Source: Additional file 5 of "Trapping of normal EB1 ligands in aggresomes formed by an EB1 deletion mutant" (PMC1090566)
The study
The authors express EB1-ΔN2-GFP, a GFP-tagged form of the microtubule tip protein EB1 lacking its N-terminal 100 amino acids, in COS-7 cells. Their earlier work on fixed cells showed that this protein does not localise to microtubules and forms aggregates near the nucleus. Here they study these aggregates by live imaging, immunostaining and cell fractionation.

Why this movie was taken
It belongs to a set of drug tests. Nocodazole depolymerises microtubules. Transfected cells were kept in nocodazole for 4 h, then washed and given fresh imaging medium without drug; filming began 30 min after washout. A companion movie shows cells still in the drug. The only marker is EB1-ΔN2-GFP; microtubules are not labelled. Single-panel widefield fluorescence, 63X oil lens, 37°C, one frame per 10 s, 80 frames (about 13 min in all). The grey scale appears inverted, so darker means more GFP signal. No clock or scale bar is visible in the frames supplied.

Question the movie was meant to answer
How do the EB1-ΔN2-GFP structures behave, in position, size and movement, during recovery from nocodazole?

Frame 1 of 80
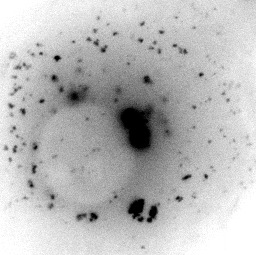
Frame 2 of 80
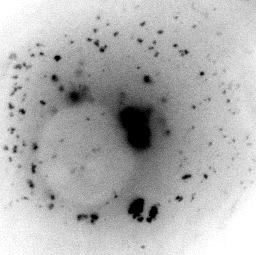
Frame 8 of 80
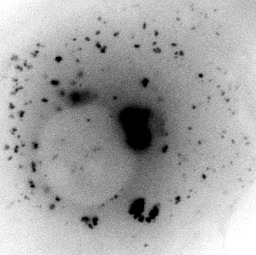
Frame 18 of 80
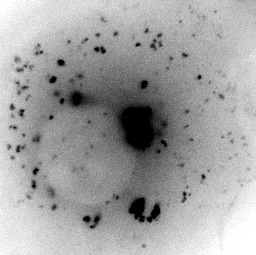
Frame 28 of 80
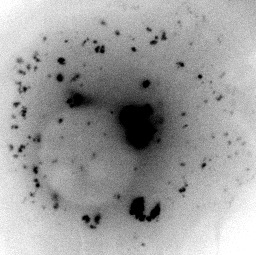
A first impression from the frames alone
The whole periphery closes in steadily during recovery, together with an edge retreat. Seen: long-followed peripheral aggregates on opposite sides drift inward at a near-constant pace, about an eighth of a nuclear diameter in 13 min. The empty area beyond the far-rim clump enlarges over the same period, while aggregates beside the nucleus hardly move. Opposite directions exclude stage drift. Established: microtubule loss raises RhoA-driven contractility, so microtubule regrowth should relax the cell. Inference: the cell may be contracting late, through delayed relaxation, light stress or rebuilt actin arcs, or a regrowing microtubule aster may be pulling the whole cytoplasm inward. The shared speed suggests a continuous network carries particles that have no motor run of their own.

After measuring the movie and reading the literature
Cell contents creep inward together after nocodazole removal
In the one cell filmed after nocodazole removal, outlying protein clumps on three sides drift slowly towards the centre at a similar average pace while one measured stretch of cell edge pulls back, which may be a gentle contraction of the cell's contents added to the fast clump movements the authors described.

The cause is untested: there is one washout cell, one marker and no inhibitor, so what follows describes a movement and only infers its origin.

Protein clumps at the rim of this recovering COS-7 cell do converge: 37 of 38 peripheral long tracks slope inward. The pattern is an almost isotropic strain of about 10% in 13 min, far outside what shuffled displacements give. Right, left and top move about 14 px each, roughly 2 um; the bottom hardly moves, on two tracks. The centre lies near the large perinuclear aggregate, and all eight ten-frame windows contract. The nucleus shrinks by 3-6% on noisy outlines, too little for magnification to explain the rest.

The edge claim is partly right. One stretch, at lower right, retreats 20 px. It is nearly still for 19 frames, and so are the three particles beside it, so they move in similar time. The upper-left boundary looks static although nearby particles move 17 px. The growing empty area is not a safe measure because the display brightens.

Is this a shared network or many motor runs? For a network: radial spread of net movement (5.9 px) matches sideways spread (5.6 px), and a particle's speed does not clearly persist or depend on brightness. Large linkable steps carry a tenth of the drift. Against it: one-frame steps are skewed, with a median well below the mean; short tracks are slower; neighbours share little movement beyond the general field. The tracker also excludes the fast runs. I put bulk contraction at 0.55 and independent slow transport at 0.35.

In the drug movie the strain is fifteen times smaller over 5 min, though not zero, and two untreated cells keep their area. Lens, exposure and drug time differ, so washout is associated, not shown to be the cause.

The paper reports a retrograde bias and assigns it to microtubule motors; the passages read do not mention collective contraction or edge retreat. Figure 3 follows one fast particle of this movie; Figure 2 shows another recovering cell, apparently drawn in but unmeasured.

Known mechanisms suffice. Washout disassembles focal adhesions, microtubules leaving adhesions can trigger myosin pulling, and cytoplasmic networks co-move in egg extract. This is a new case of a known kind, useful as a warning that part of the retrograde bias in this cell may be carriage by its surroundings.

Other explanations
1. Independent intermittent dynein transport averaging to a slow drift (about 0.35). For: the paper's account; nearly absent in drug; focus near the aggregate; skewed one-frame steps; fast runs (Fig. 3C-F). Against: radial spread does not exceed tangential, large steps carry only about 10% of the net, and edge and folds move. Short slow runs are not excluded.
2. Drivers of a bulk contraction (within the 0.55): (a) adhesion release or Rho rebound: washout disassembles focal adhesions, fewest at 15 min and still low at 120 min (PMC6435757), and microtubule withdrawal can trigger myosin pulling (PMC11217342); no adhesion or actin marker here. (b) A regrowing aster pulling the network; no microtubule marker. (c) Light damage: 80 exposures and no dark control; S4 and S2 do not contract comparably but differ in lens, length and dose.
3. Migration, neighbour pull, drift, focus or magnification (about 0.1): opposed directions and near-isotropy disfavour these; the nuclear radius dip of up to 6% leaves a small focus contribution possible.

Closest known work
Nearest: PMC1090566 (opened; source), same movie and retrograde bias, attributed to motor runs. Left as new: the measured common slow strain and the edge retreat in this one cell. PMC6435757 (opened, passages): washout disassembles focal adhesions in SUM159 cells; same manipulation, overlapping time, no cytoplasmic movement. PMC11217342 (opened, passages): microtubule targeting and withdrawal causes centripetal adhesion sliding through GEF-H1 and myosin-II; local and optogenetic. PMC7759381 (opened, passages): organelles, microtubules and F-actin move together under dynein and actomyosin in frog egg extract; same kind of collective movement, different system. PMC12237251 (opened, one passage): cites actin-driven retrograde flow of vimentin; no aggregates. PMC2705188 and PMC8718804 (abstracts only): microtubule loss activates RhoA contraction; blue light alters motility.

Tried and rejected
Global drift: only 2-4 px. Magnification: insufficient. Dark-area growth as edge measure: confounded by brightening and not steady. Rare large steps carrying the drift: about 10% of net among linkable steps. Brightness-dependent speed: none clear. Uniform edge retreat: rejected. My earlier suggestion that particles move before the edge: withdrawn, since the 3 particles beside the measured edge were also nearly still until frame 18. Searches for a report of cell contraction during nocodazole recovery found none, open-access titles and abstracts only.

